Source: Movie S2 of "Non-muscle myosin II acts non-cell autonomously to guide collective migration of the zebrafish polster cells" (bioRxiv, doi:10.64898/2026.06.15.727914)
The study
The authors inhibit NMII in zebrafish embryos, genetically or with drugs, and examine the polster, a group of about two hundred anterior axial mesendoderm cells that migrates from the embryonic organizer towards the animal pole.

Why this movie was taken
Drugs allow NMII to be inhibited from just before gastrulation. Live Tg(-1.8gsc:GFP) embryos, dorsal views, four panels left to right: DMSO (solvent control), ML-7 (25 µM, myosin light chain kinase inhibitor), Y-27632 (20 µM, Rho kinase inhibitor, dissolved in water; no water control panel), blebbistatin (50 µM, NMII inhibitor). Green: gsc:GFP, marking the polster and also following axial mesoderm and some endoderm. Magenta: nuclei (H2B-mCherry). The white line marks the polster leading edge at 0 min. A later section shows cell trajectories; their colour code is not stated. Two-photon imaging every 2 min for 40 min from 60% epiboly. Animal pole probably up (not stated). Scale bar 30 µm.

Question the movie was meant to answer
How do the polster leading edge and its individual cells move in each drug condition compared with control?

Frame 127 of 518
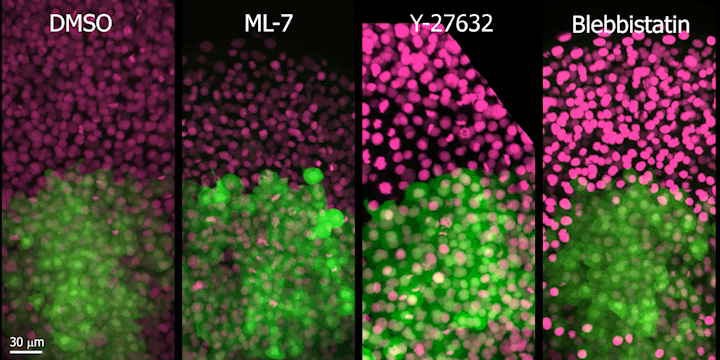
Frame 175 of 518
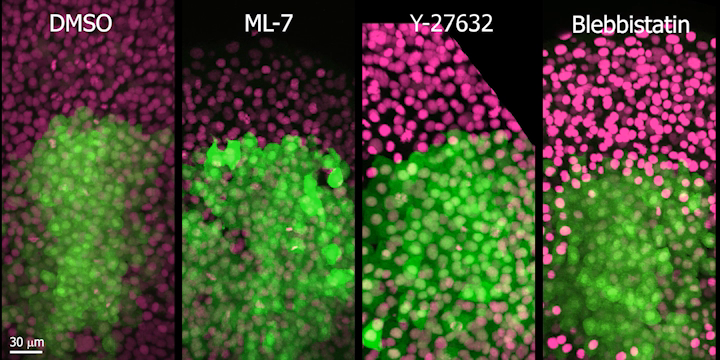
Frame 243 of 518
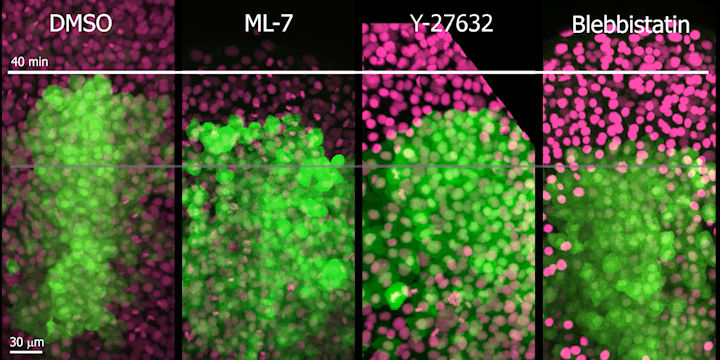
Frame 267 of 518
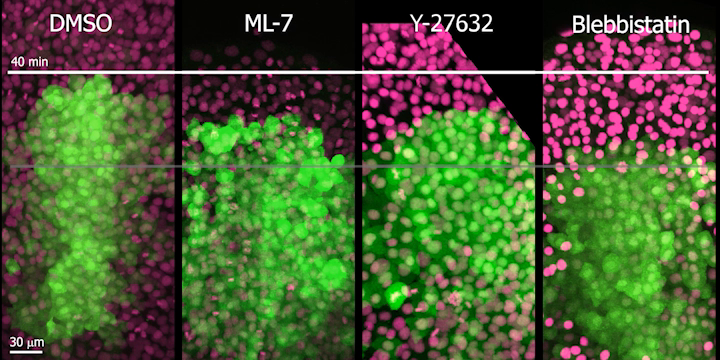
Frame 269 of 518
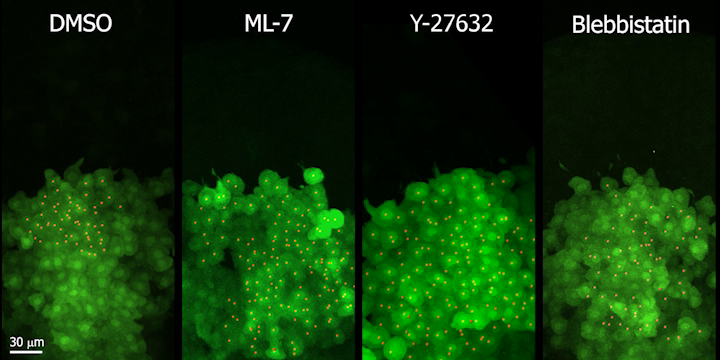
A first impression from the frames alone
The ectoderm moves in opposite directions under ML-7 and Y-27632, so the drug ranking depends on the reference frame. Frames and notes: the ML-7 and Y-27632 fronts advance about equally (50-57 µm), but ectodermal nuclei shift about 10 µm backward under ML-7 and about 12 µm forward under Y-27632. They shift no more than about 2 µm in the control and blebbistatin embryos. Relative to ectoderm, the ML-7 front would gain roughly 60-67 µm and the Y-27632 front only about 38-45 µm, much closer to blebbistatin's 30 µm. Established knowledge: zebrafish mesendoderm and the overlying neurectoderm are coupled by friction, so the ectodermal shift need not be stage drift. Inference: the two kinase inhibitors may differ in true polster migration or in how polster and ectoderm drag each other, and equal front displacement would hide this.

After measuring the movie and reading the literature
Outer tissue drift differs between embryos, not drugs
In the two drug-treated fish embryos shown, the outer tissue ahead of the migrating cells really does shift in opposite directions, but two undrugged embryos differ from each other just as much, so one embryo per drug cannot tie the difference to the drug, and whether it is turning of the embryo or real tissue flow was not settled.

The missing tests come first. Whole-embryo drift can only be excluded with yolk, enveloping-layer or fixed landmarks, and a drug effect needs replicate embryos. Neither is available here, so cause remains untested.

What is seen: as the polster advances, ectoderm just ahead of it moves back 13 µm in the ML-7 embryo and forward 9 µm in the Y-27632 embryo. Image correlation agrees, except in the 2 of 6 Y-27632 windows at the black image corner. Two details of the first reading fail. DMSO ectoderm is not still: it moves back 10 µm ahead of the front and about 30-36 µm further back. Y-27632 ectoderm moves mainly sideways, 26 µm to the right.

Measured against ectoderm, ML-7 gains 63 µm and Y-27632 48, so their order flips in these embryos; the authors' own track dots give about 52 and 43. That arithmetic is right, but its link to the drugs is not supported. In Movie S1, the uninhibited control ectoderm moves forward 15 µm, DN-MLCK back 25 and DN-ROCK back 12. Forward motion occurs in 1 of 2 controls and 1 of 2 ROCK-inhibited embryos. The two controls differ by 25 µm, more than the 22 µm between the two drugs. The 15 µm ranking gap is likewise smaller than the 29 µm difference between controls measured against ectoderm.

Two causes remain close. Ectoderm and polster share step-by-step jitter in 4 of 4 panels, and ectoderm moves more rearward towards the rear in 6 of 7 embryos on different offsets, which suits a frame offset added to normal flow. Against this, Y-27632 ectoderm slips 24 µm right over a polster that moves only 6, its sideways motion grows towards the polster, and it is the one embryo without a clear gradient. Simple rigid translation is therefore insufficient there; real tissue flow contributes.

Every inhibited embryo, 5 of 5, gains less against ectoderm (36-63 µm) than both controls (74, 102), so the paper's main result stands in the embryos shown. Figures 1-3, S1 and S2 plot no ectodermal motion, and no drift correction is described. Opposing neurectoderm flows coupled to mesendoderm are published for later wild-type stages.

What is left is a methodological caution: subtracting ectoderm changes single-embryo front values by about 6-25 µm, enough to reorder two drugs but not to mask inhibition.

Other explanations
1. Rigid offset (drift, rotation, tilt) explains most of it: about 40%. For: shared step jitter, 4 of 4 panels. Against: lateral polster-ectoderm mismatch and gradient in Y-27632.
2. Real but not drug-linked variation in normal tissue flow: about 45%. For: opposing midline neurectoderm flows and motion of animal-pole cells towards arriving mesendoderm are published; Y-27632 tissue slip is real relative motion. Against: published flows are around 8.25-8.5 hpf, later than this movie; they do not specifically predict the Y-27632 sideways motion.
3. Drug-specific coupling or counterflow change under Y-27632: about 12%. For: odd one out in gradient and direction among 4 drug panels. Against: DN-ROCK backward, a control forward; n = 1; no water-control panel.
4. Tracking artefact: about 3%. PIV and injected shifts argue against it.

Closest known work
PMC12227548 (opened, passages read). Same: wild-type anterior neurectoderm has forward and rearward flows along the midline, attributed to coupling with migrating mesendoderm, and cells near the animal pole move towards it. Differs: later stage (about 8.5 hpf), aligned landmarks, no ROCK or MLCK inhibition in the passages read. What is left as new: only an ectodermal shift measured in single NMII-inhibited embryos at 60% epiboly, without an established drug effect.
PMC5635970 (Smutny 2017, friction forces): attempted, not in the open collection; known only through citation in PMC12227548.
PMC4339552, PMC6365057: search listings only, not opened; about polster migration.

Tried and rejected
My first draft called this an artefact of embryo position at 60%; a check went against pure rigid translation in Y-27632, so that was lowered and the label changed. A GFP threshold failed for the blebbistatin front, replaced in a check. Frame 240 front values rejected (drawn line detected). Nearest-neighbour dot linking undercounted DMSO (35 µm), and modal-lag velocities were unstable; replaced by velocity-predicted linking, stable to 7 starting guesses within 7 µm. The earlier ahead/behind step correlation mixed tissues. The a check rear bands in S1 mixed polster nuclei; a check repeats them on non-GFP nuclei only, though low-GFP mesoderm cannot be excluded. S1 used 12 distinct images.

